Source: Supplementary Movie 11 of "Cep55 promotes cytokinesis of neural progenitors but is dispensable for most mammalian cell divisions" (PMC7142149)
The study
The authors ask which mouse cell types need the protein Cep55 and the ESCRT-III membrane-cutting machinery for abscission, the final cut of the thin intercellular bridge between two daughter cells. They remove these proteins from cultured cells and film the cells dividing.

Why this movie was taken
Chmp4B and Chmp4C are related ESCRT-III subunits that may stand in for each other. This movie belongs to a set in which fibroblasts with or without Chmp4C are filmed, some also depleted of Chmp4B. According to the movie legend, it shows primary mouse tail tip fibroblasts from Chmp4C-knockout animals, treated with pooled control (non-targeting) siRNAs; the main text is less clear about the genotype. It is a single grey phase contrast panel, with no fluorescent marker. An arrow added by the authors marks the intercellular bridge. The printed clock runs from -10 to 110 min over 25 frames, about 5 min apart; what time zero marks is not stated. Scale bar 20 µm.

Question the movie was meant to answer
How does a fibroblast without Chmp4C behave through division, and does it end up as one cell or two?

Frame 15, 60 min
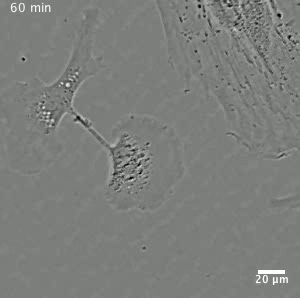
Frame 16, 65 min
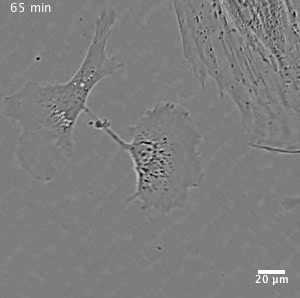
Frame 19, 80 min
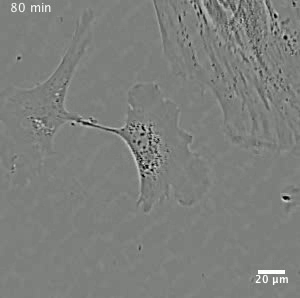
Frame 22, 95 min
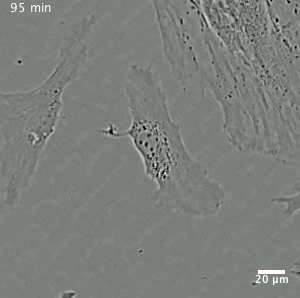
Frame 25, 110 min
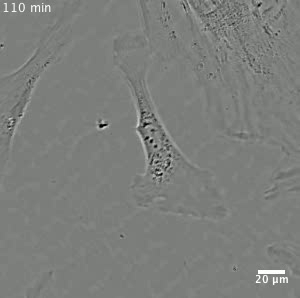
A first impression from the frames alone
The bridge fails on both sides of a dense knob, in sequence, and leaves it outside both cells. The bridge is continuous at 90 min. By 95 min the first daughter's side is bare and the knob has sprung toward the sister. At 100 min the sister's arm is little more than a speck, and by 110 min the knob sits alone while the sister's edge has withdrawn, leaving a pointed nub. The two releases are only about 5-10 min apart. Two-sided abscission that frees a midbody remnant is known in other cells, but the rapid recoil suggests a connection under load, so two traction ruptures are equally possible (inference). If two-sided release is frequent without Chmp4C, another ESCRT-III subunit may serve both arms. If it is mechanical, the final cell number says little about ESCRT.

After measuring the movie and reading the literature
Dividing fibroblast leaves a bridge remnant behind
In one filmed division of a mouse fibroblast lacking Chmp4C, the bridge between the daughters came apart first on one side of a dense knob and 5-15 minutes later on the other, leaving the knob on the dish outside both cells when filming stopped.

What decides the mechanism cannot be tested here: there is no midbody, membrane or Chmp4B marker, no change of traction and no matched wild-type movie. What follows is one division, 1 of 4 separated phase-contrast fibroblast divisions viewed.

Two daughters of a Chmp4C-lacking fibroblast stay joined by a thin, straight bridge carrying a dense knob closer to daughter A than to its sister. The question is how that bridge ends.

The observation holds. The recording jumps between frames, so I aligned frames on the static background, which agreed with a neighbouring cell to about 1-1.5 pixels per step. At 90 min the bridge is unbroken. At 95 min daughter A's side is bare, and the knob has moved 19 µm toward the sister while the arm between them halved from 29 to 14 µm. That is genuine recoil. A faint stub of about 7 µm trails from the knob on the broken side, its outer end near the noise limit. At 100 min a visible fragment of the sister's arm remains, but does not pass the thread test. At 110 min no thread is detectable, although the same test finds the arm at 85-95 min. From 105 to 110 min the knob stays within about 2 pixels while the gap grows to 26 µm. Between 100 and 105 min the knob and the sister's edge shift sideways together, so a last tether until 105 min is possible. Later re-uptake would be unseen.

That the knob is a midbody is inferred from place and density. A loaded bridge is supported by straightness and recoil. But the bridge held roughly steady length for 15 min before failing, and an enzymatic cut in a tense bridge would recoil too. Rupture is only slightly favoured over ordinary two-sided abscission. In HeLa cells, relaxing a bridge hastens abscission on the other side, which would give the same sequence.

Nothing links this to missing Chmp4C. None of three other separated divisions shows a clear free remnant; in a fluorescent wild-type movie it stays with one daughter. Chmp4B is present in control-siRNA cells, so the first reader's idea of another subunit serving both arms is untested.

The paper counts whether cells separate and how long they take; I found nothing on which side lets go or the remnant's fate. It argues that traction is not essential. Release of the midbody by cuts on both sides is textbook, and tension rupture in human fibroblasts is published. This is one clear example of a known outcome, useful as a reminder that "separated" can hide different routes.

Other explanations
1. Ordinary two-sided ESCRT abscission: about 40%, not distinguishable here. For: sequential cuts on both sides are textbook; Chmp4B is still present in control-siRNA cells (Fig. 7b); a drop of tension triggers abscission on the other side about 25 min later in HeLa (PMC9730121). Against: wild-type fibroblasts often divide with no Chmp4B at the bridge (8/25 in the paper).
2. Knob is a bleb, retraction bead or debris on the bridge: about 15-20% (a question of identity, separate from the mechanism odds). For: satellite beads from 55 min, off-centre, irregular, changing area. Against: a dense body can be followed from about 65 min.
3. Knob still tethered by an unresolved thread at 110 min: about 10%. Against: flat profile, and at 105-110 min the knob moves about 2 px while the nub moves about 11. For: the shared step at 100-105 min.
4. Drift, focus or compression artefact: under 3%.
5. Effect of Chmp4C loss: no evidence; one cell, no matched control.

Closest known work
Nearest: PMC6174351 (passages opened), review: abscission on one or both sides of the midbody, the latter releasing it outside the cells. Same outcome.
PMC9730121 (passages opened), review: a second cut usually follows on the other side and yields a remnant; a tension drop triggers abscission in HeLa; traction rupture considered. Covers both readings.
PMC5823655 (passages opened): human fibroblasts separate by tension rupture without ESCRT, after the midbody has dissolved; here a dense body persists.
PMC7994562, PMC6639393 (abstracts only): midbody remnants shed outside cells; engulfed later.
PMC7142149 (source, passages opened): no remnant fate found.
Left as new: only one example, in one Chmp4C-/- mouse tail fibroblast division, of a known outcome.

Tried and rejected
Stage drift as the cause of the recoil: rejected by registration. Knob still following the sister: rejected for 105-110 min, not for 100-105 min. Progressive bridge stretching up to the break: not seen (hand-read). A general Chmp4C-/- phenotype: not testable with one cell, and not repeated in Movie 12, where Chmp4B was also depleted. Thread search: arms at 85, 90 and 95 min were detected as positive controls, so the null at 110 min counts down to image resolution; the fragment at 100 min did not pass. Not runnable: midbody, membrane or Chmp4B marking, traction change, a matched wild-type count, sampling faster than 5 min.

